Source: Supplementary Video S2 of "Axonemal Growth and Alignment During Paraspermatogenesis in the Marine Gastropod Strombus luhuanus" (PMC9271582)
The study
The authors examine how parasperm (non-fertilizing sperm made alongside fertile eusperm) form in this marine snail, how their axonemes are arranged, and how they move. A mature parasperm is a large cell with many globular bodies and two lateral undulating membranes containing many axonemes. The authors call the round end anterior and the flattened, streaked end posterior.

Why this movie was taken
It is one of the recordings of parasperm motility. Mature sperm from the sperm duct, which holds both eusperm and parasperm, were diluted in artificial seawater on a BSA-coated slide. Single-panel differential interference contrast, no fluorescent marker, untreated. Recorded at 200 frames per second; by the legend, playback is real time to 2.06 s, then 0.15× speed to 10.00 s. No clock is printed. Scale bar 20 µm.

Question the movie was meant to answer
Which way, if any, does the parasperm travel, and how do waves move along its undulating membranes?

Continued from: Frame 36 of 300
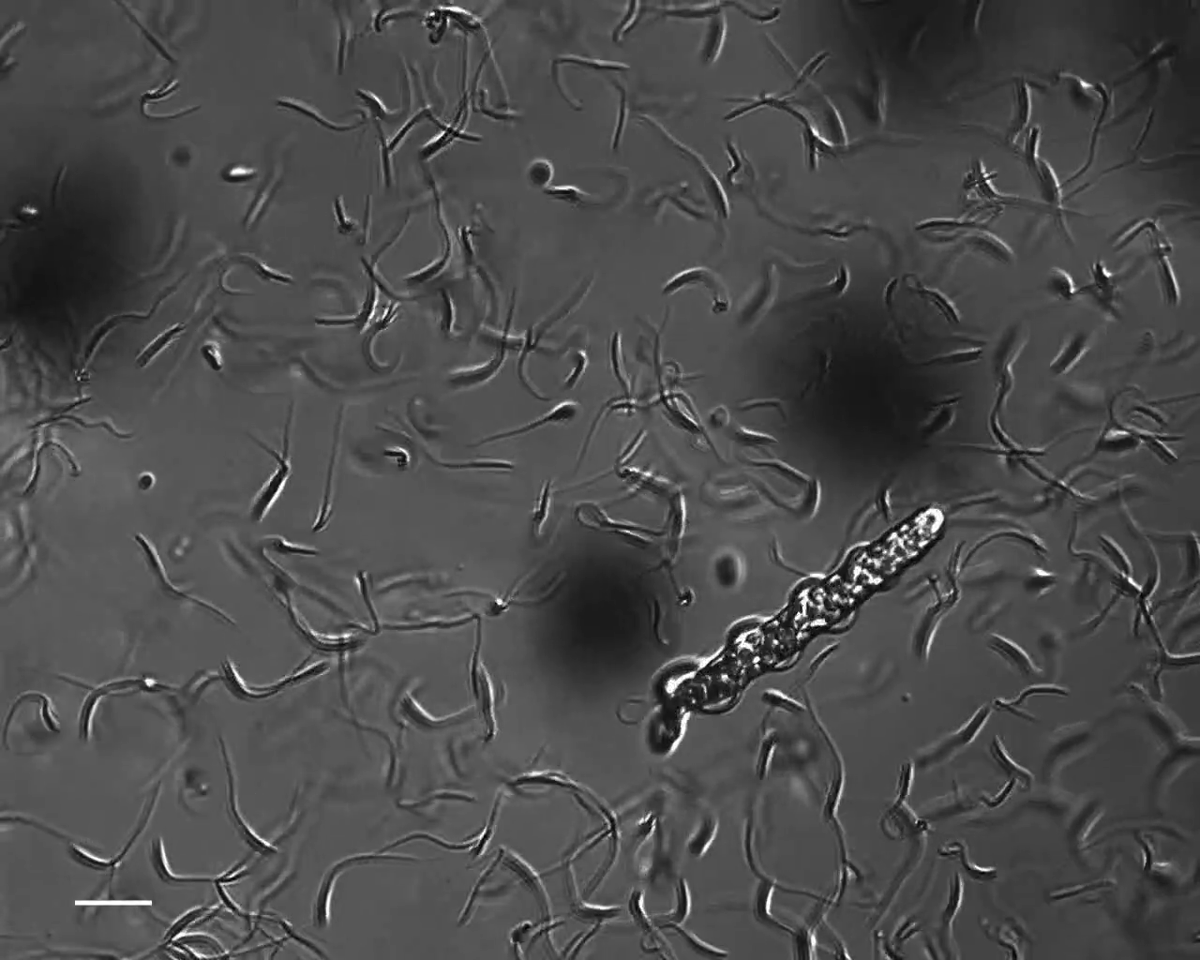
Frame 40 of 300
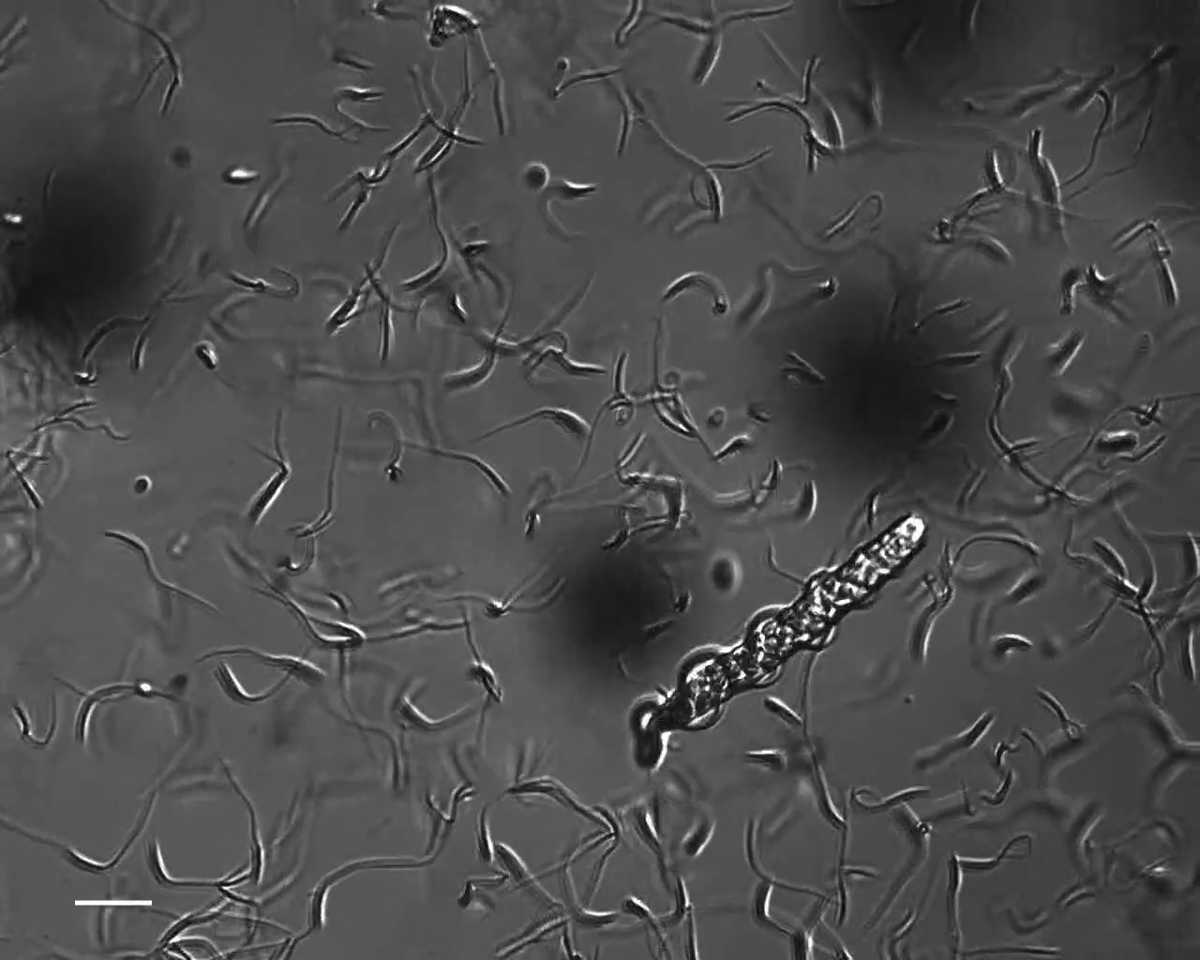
The parasperm keeps swimming narrow end first, with its membranes still supplying steady thrust. Its blunt end advances about 6 µm in 0.13 s, near 45 µm/s, and the trunk remains straight.

Both membranes appear to contribute to the posterior fold. As a shoulder bulge re-forms on one flank, a rounded lobe appears near the tip on the other, then narrows toward the free end while the shoulder sharpens. The folded shape recurs after about three displayed frames, but bulges on the shoulder flank return slightly nearer the tip and those opposite nearer the blunt end. The axonemes of each membrane bend together, while the two membranes slowly shift relative to each other. Wave direction remains ambiguous.

The filament looped beside the tip disappears, so the idea of attachment is weakened. A nearby eusperm extends toward the parasperm's shoulder, then bends away as the cell passes. The loop may have been part of this eusperm, making brief contact or overlap likelier than transport.

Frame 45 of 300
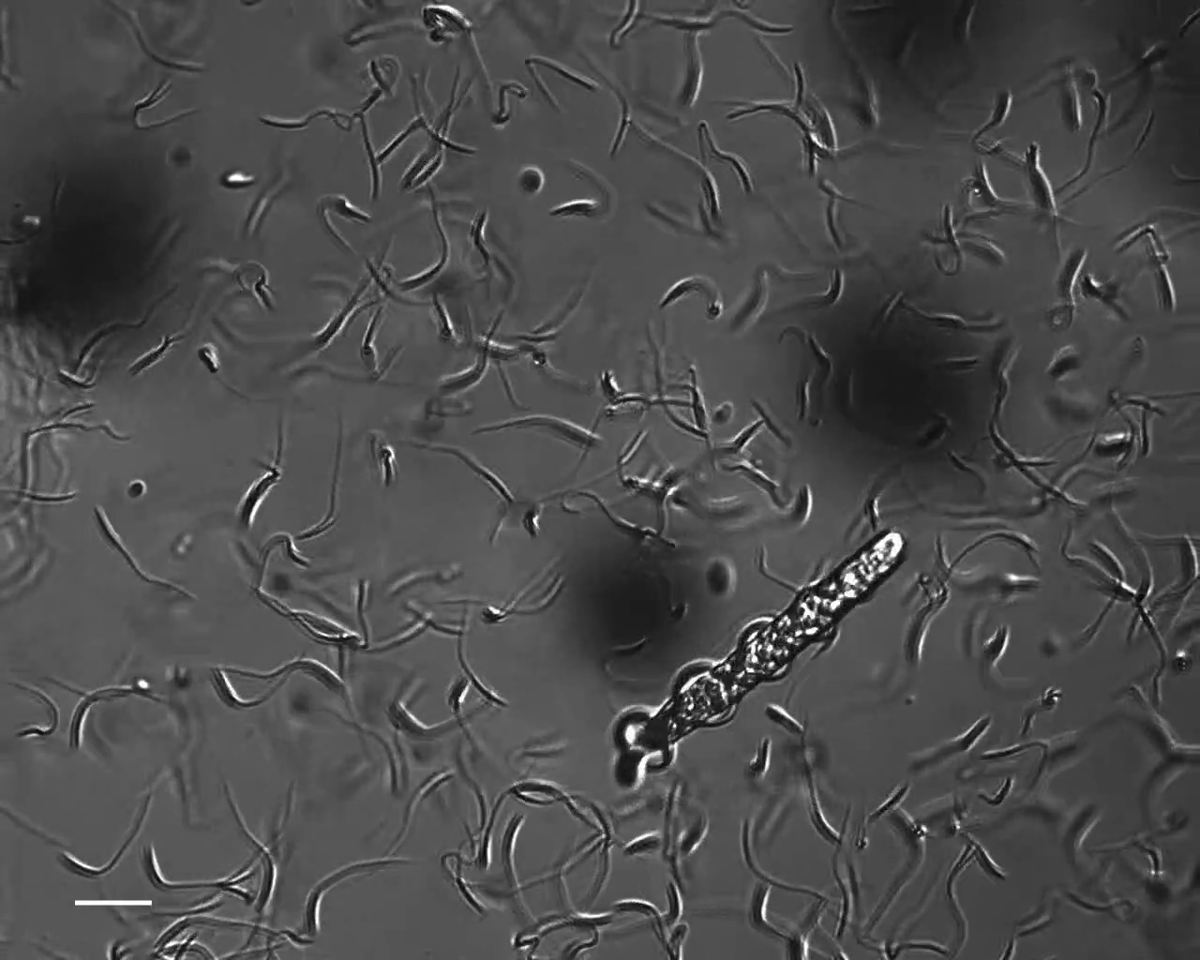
The parasperm holds its course, narrow end leading, and both ends advance about 7 µm in 0.17 s, again near 43 µm/s. The posterior fold passes through the same sequence, shoulder bulge to neck bulge to paired lobes at the tip. Each recurrence after three displayed frames brings one flank's bulges slightly nearer the tip and the other's slightly nearer the blunt end. Each membrane therefore keeps its own steady rhythm, with wave direction still unresolved.

The steady pace allows a rough upper estimate of how well the membranes grip the water. If the roughly 22 µm bulge spacing is one wavelength, the cell gains about 4 µm over the slide per beat at 10 Hz, or 2 µm at 20 Hz, only 10–20% of a wavelength; any current that carries it would lower this. Such slip is expected when viscosity dominates and a bulky trunk adds drag.

Eusperm near the trunk and ahead of the shoulder flex and reorient on their own, and none is visibly carried along.

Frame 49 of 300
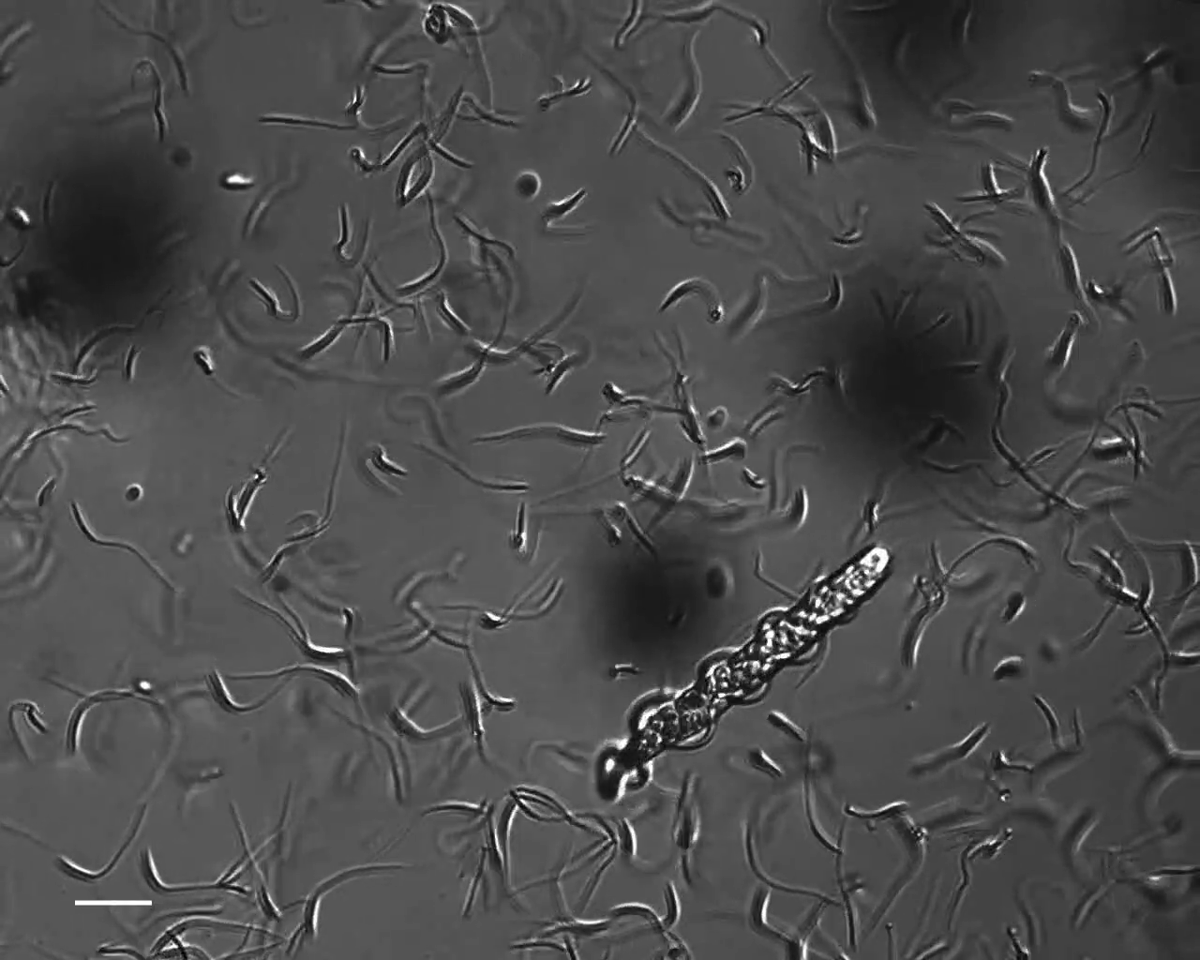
The parasperm keeps swimming narrow end first on the same straight course, its membranes still beating with a stable rhythm. The cell advances about 5 µm in 0.13 s, roughly 40 µm/s. This is no clear slowing, because the folding tip makes its position uncertain by a micrometre or so.

The posterior fold passes through just over one apparent cycle. The lobed tip gives way to a large neck bulge, stronger on one flank, and the first two shapes then recur after three displayed frames. At the recurrence, the stronger shoulder bulge again lies slightly nearer the tip, but bulges on the opposite flank lie slightly nearer the blunt end. Axonemes within one membrane therefore seem to keep a nearly fixed phase relation, whereas the two membranes slide out of register. Wave direction stays unresolved.

A slender, hooked filament, probably a eusperm tail, touches the trunk's flank yet stays in place as the trunk slides past. This apparent contact therefore produces no visible transport. A short eusperm near the shoulder reorients independently.

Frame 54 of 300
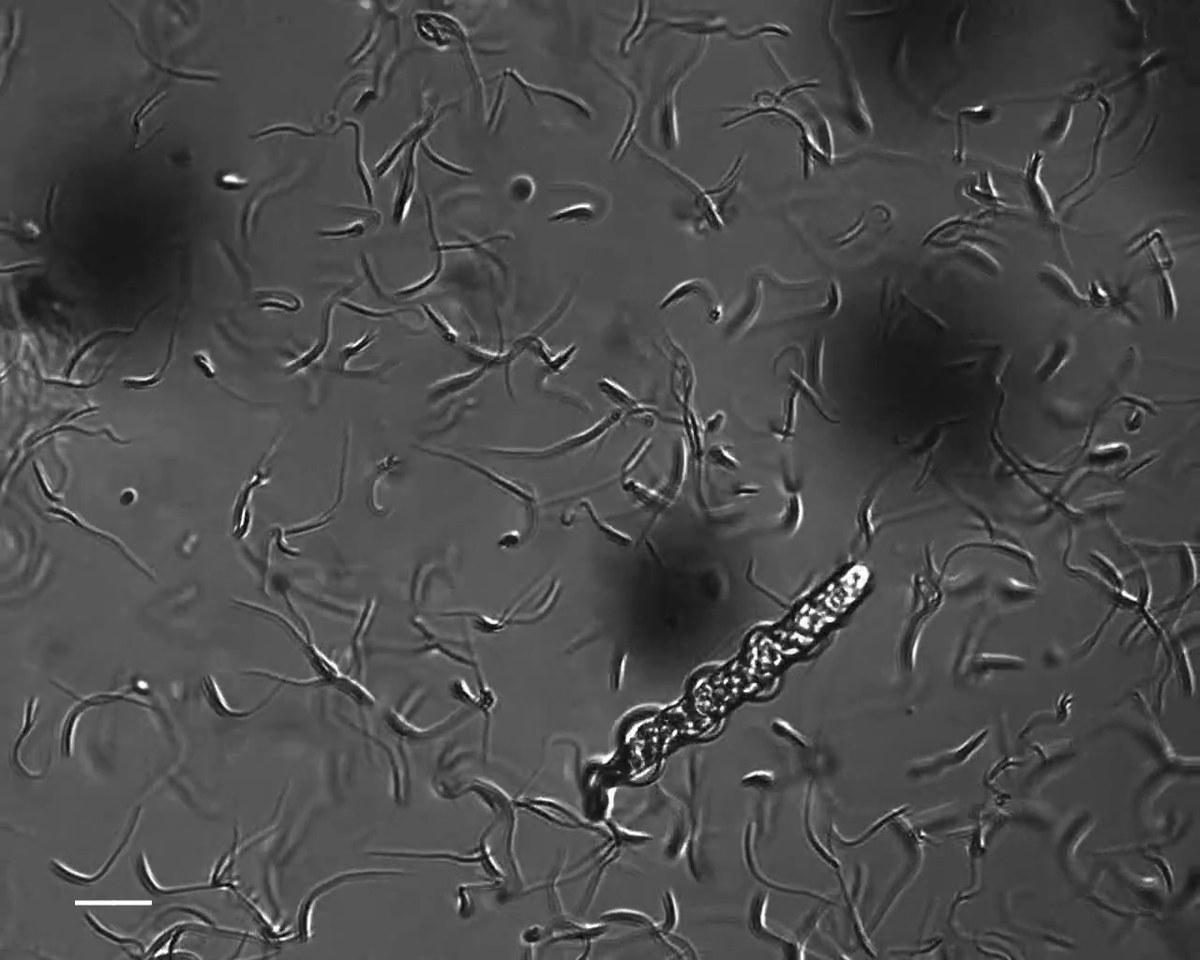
The parasperm keeps swimming narrow end first, and its membranes keep the same beat. Both ends advance about 7 µm in 0.17 s, roughly 41 µm/s. The lobed tip, neck bulge and shoulder bulges each return three displayed frames later, with the flanks still shifting in opposite senses. Each membrane thus keeps its timing, but wave direction remains unresolved.

Part of this travel may come from moving water. Small rounded bodies suspended well away from the cell drift roughly 1.5–2 µm in the same general direction, suggesting a flow near 10 µm/s at their depth. Large, strongly blurred bodies at another depth move roughly the opposite way, at about 25 µm/s, so the water is probably shearing, unless those bodies propel themselves. The current at the parasperm itself is therefore uncertain. If it matches the small bodies, swimming relative to the water is nearer 30 µm/s, with correspondingly less progress per beat.

The narrow tip now reaches a tangle of flexing eusperm ahead, but none is visibly pushed or carried along yet.

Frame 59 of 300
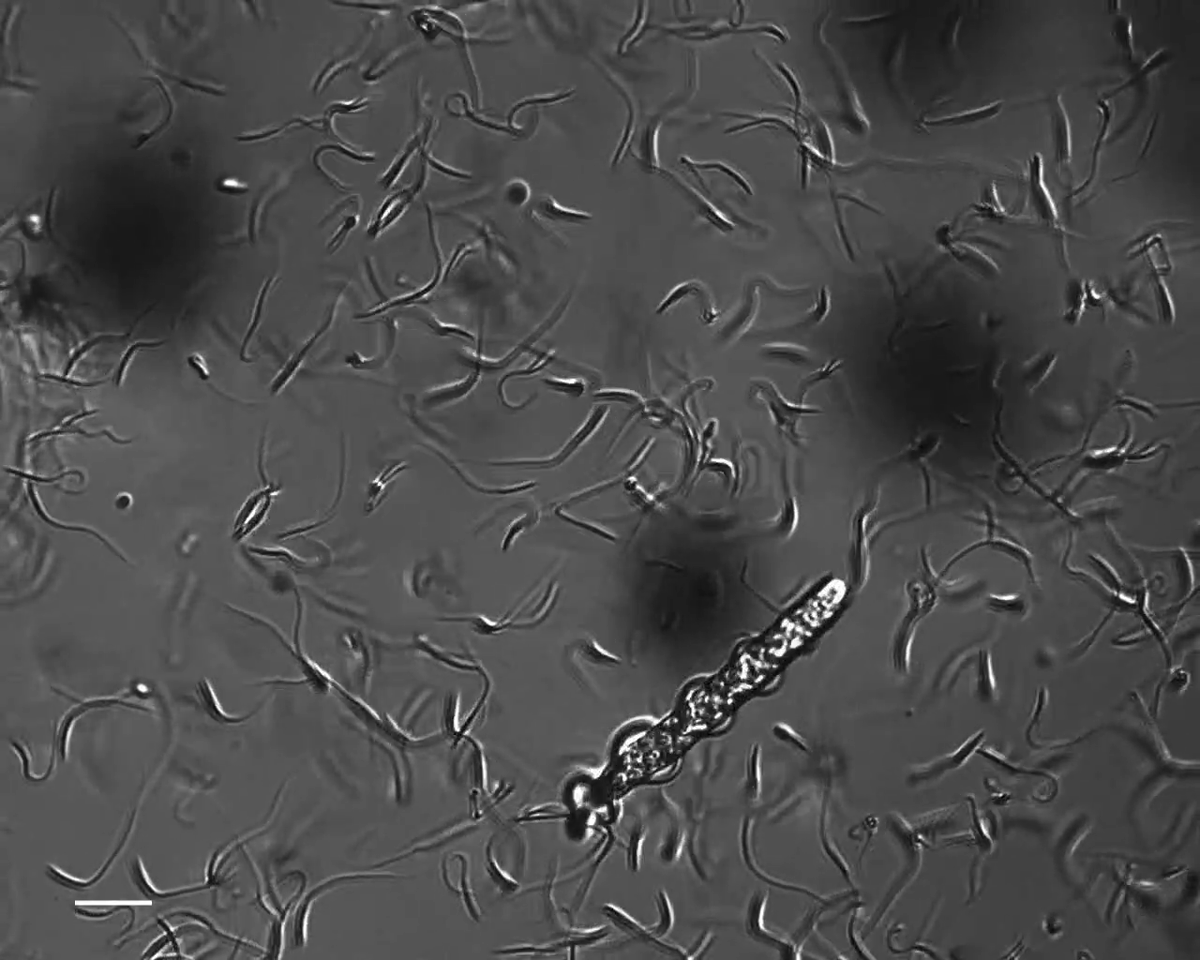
The parasperm drives its narrow tip into the eusperm tangle without losing speed. Both ends advance about 6.5–7 µm in 0.17 s, near 40 µm/s, and the trunk stays straight, so contact adds too little resistance to stall the membranes or buckle the cell. Fine filaments now project from around the tip, but the tangle largely keeps its place while flexing. The parasperm is probably sliding over or beneath these eusperm rather than collecting them. At the blunt end, more of another eusperm becomes visible as the trunk moves off, fitting a cell uncovered and left behind rather than towed.

The posterior beat survives this contact: tip, neck and shoulder shapes return after three displayed frames, slightly nearer the tip on one flank and nearer the blunt end on the other. Each membrane therefore keeps its rhythm, though wave direction is still ambiguous. Suspended round bodies again drift about 1.5–2 µm the same general way. If the same flow, near 10 µm/s, reaches the cell, its swimming speed through the water is nearer 30 µm/s.

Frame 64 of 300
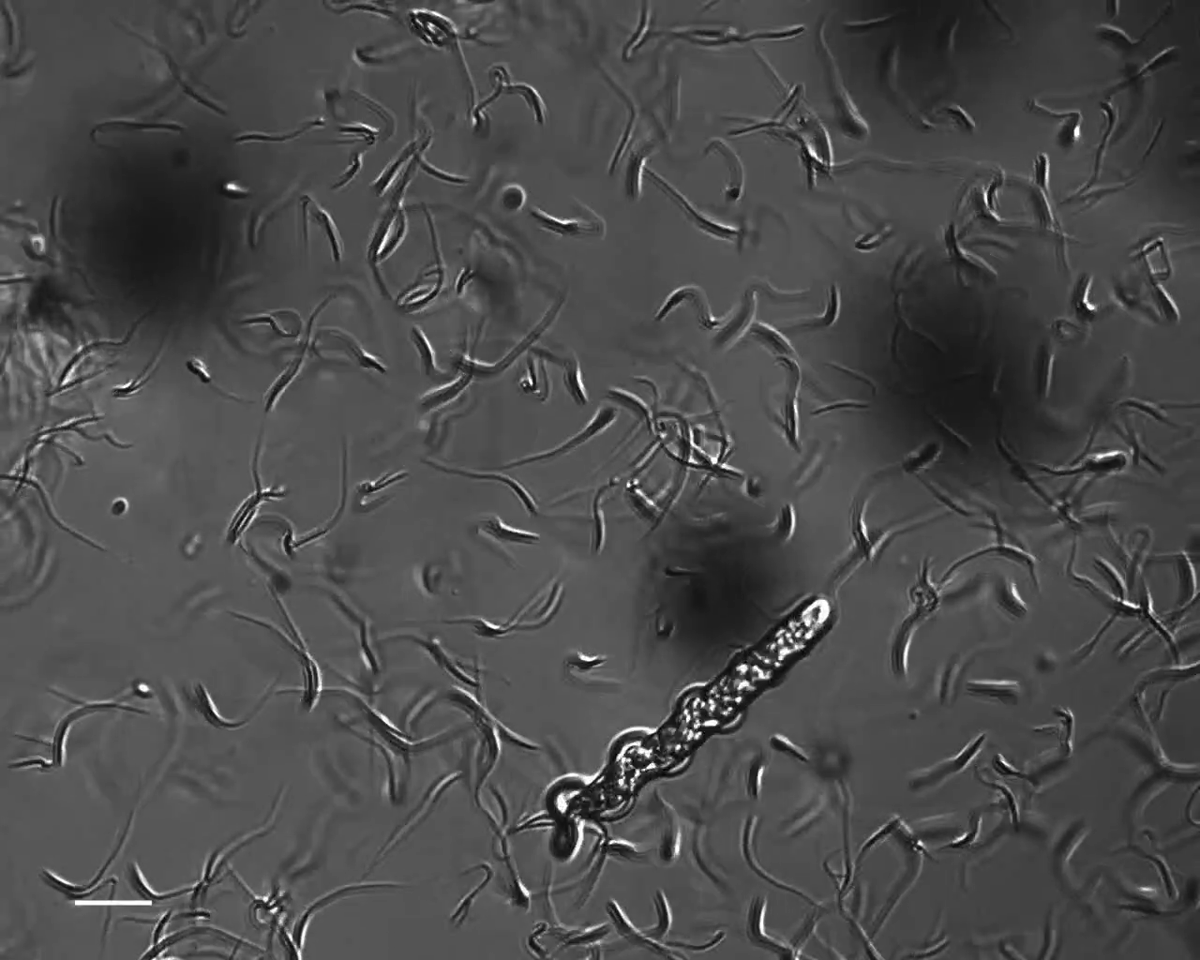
The parasperm continues posterior-first through the eusperm tangle at an unchanged pace. Its blunt end advances about 7 µm in 0.17 s, close to 43 µm/s, and the straight trunk does not buckle. Its membranes therefore still produce enough thrust to overcome both viscous drag and any added contact resistance. Suspended round bodies again drift about 1.5–2 µm the same general way, so part of this travel is probably flow.

The folded tip and bulging shoulder return close to their earlier forms after three displayed frames. Contact has not visibly upset axonemal coordination, but wave direction remains unresolved. The legend places the switch to slow playback about now, yet the cell's steps and shape changes are still as large as in real time.

Fine filaments flank the tip but stay roughly in place as it passes. Behind the blunt end, a thin thread, probably a eusperm tail, extends from a eusperm that is left behind. The tail was probably uncovered, although brief adhesion is possible; neither end shows towing.

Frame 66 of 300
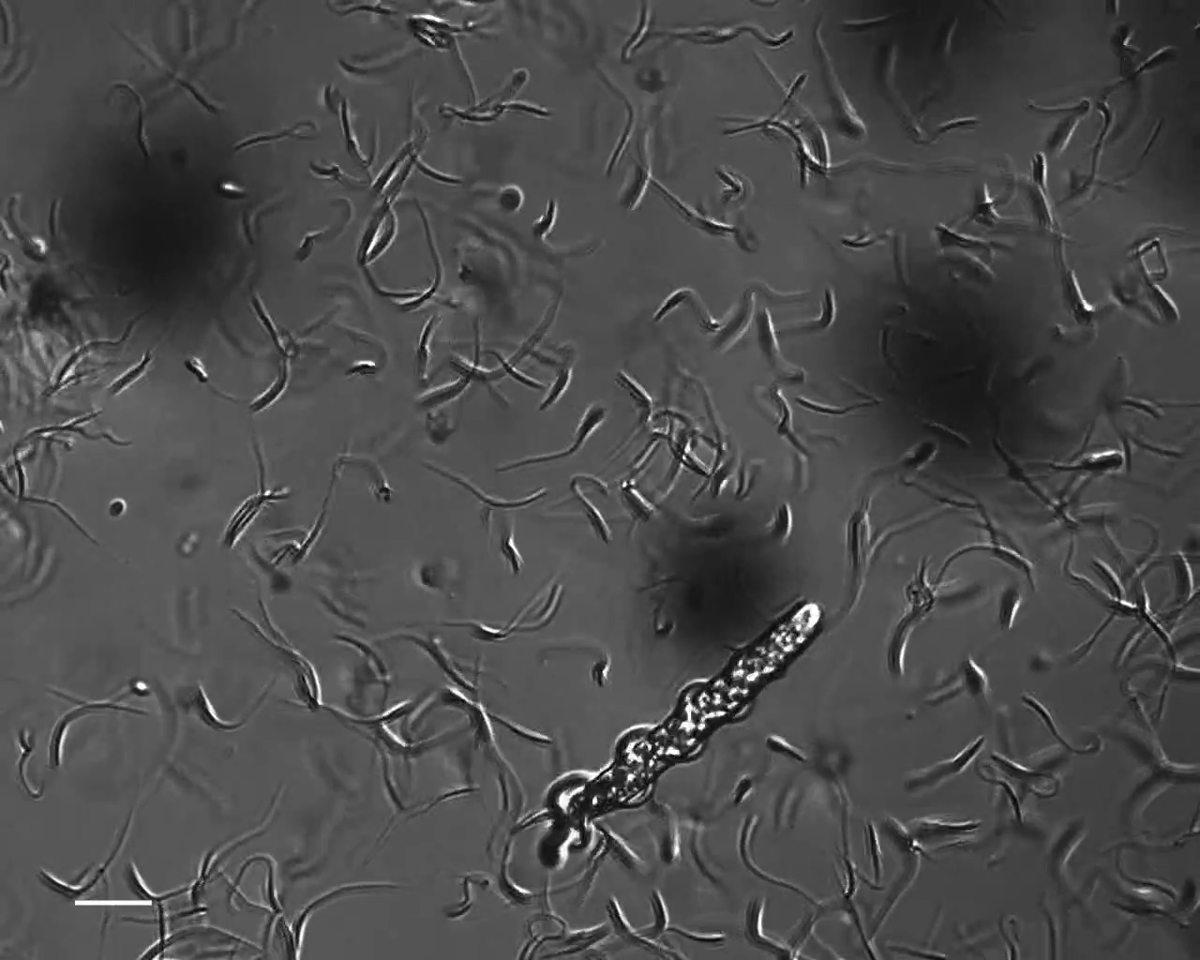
The parasperm keeps swimming narrow end first on its straight course, with its membrane beat uninterrupted. Its blunt end advances about 3 µm in 0.07 s at the nominal frame rate. That matches the earlier pace within error over so short a step, so thrust has not visibly changed.

The posterior fold shifts its shape without completing a cycle. By the end it resembles its starting form, but the flank bulges sit roughly 5 µm nearer the blunt end when measured along the cell. They still shift by about a third of their spacing or more between displayed frames, and nearby eusperm also change shape markedly, so slow playback has not clearly begun and wave direction remains ambiguous.

The thin thread behind the blunt end, probably a eusperm tail, now curves away with a gap opening beside the cell. This weakens adhesion as an explanation and fits a tail merely uncovered. The filaments around the leading tip stay in place, so still no eusperm is visibly towed.

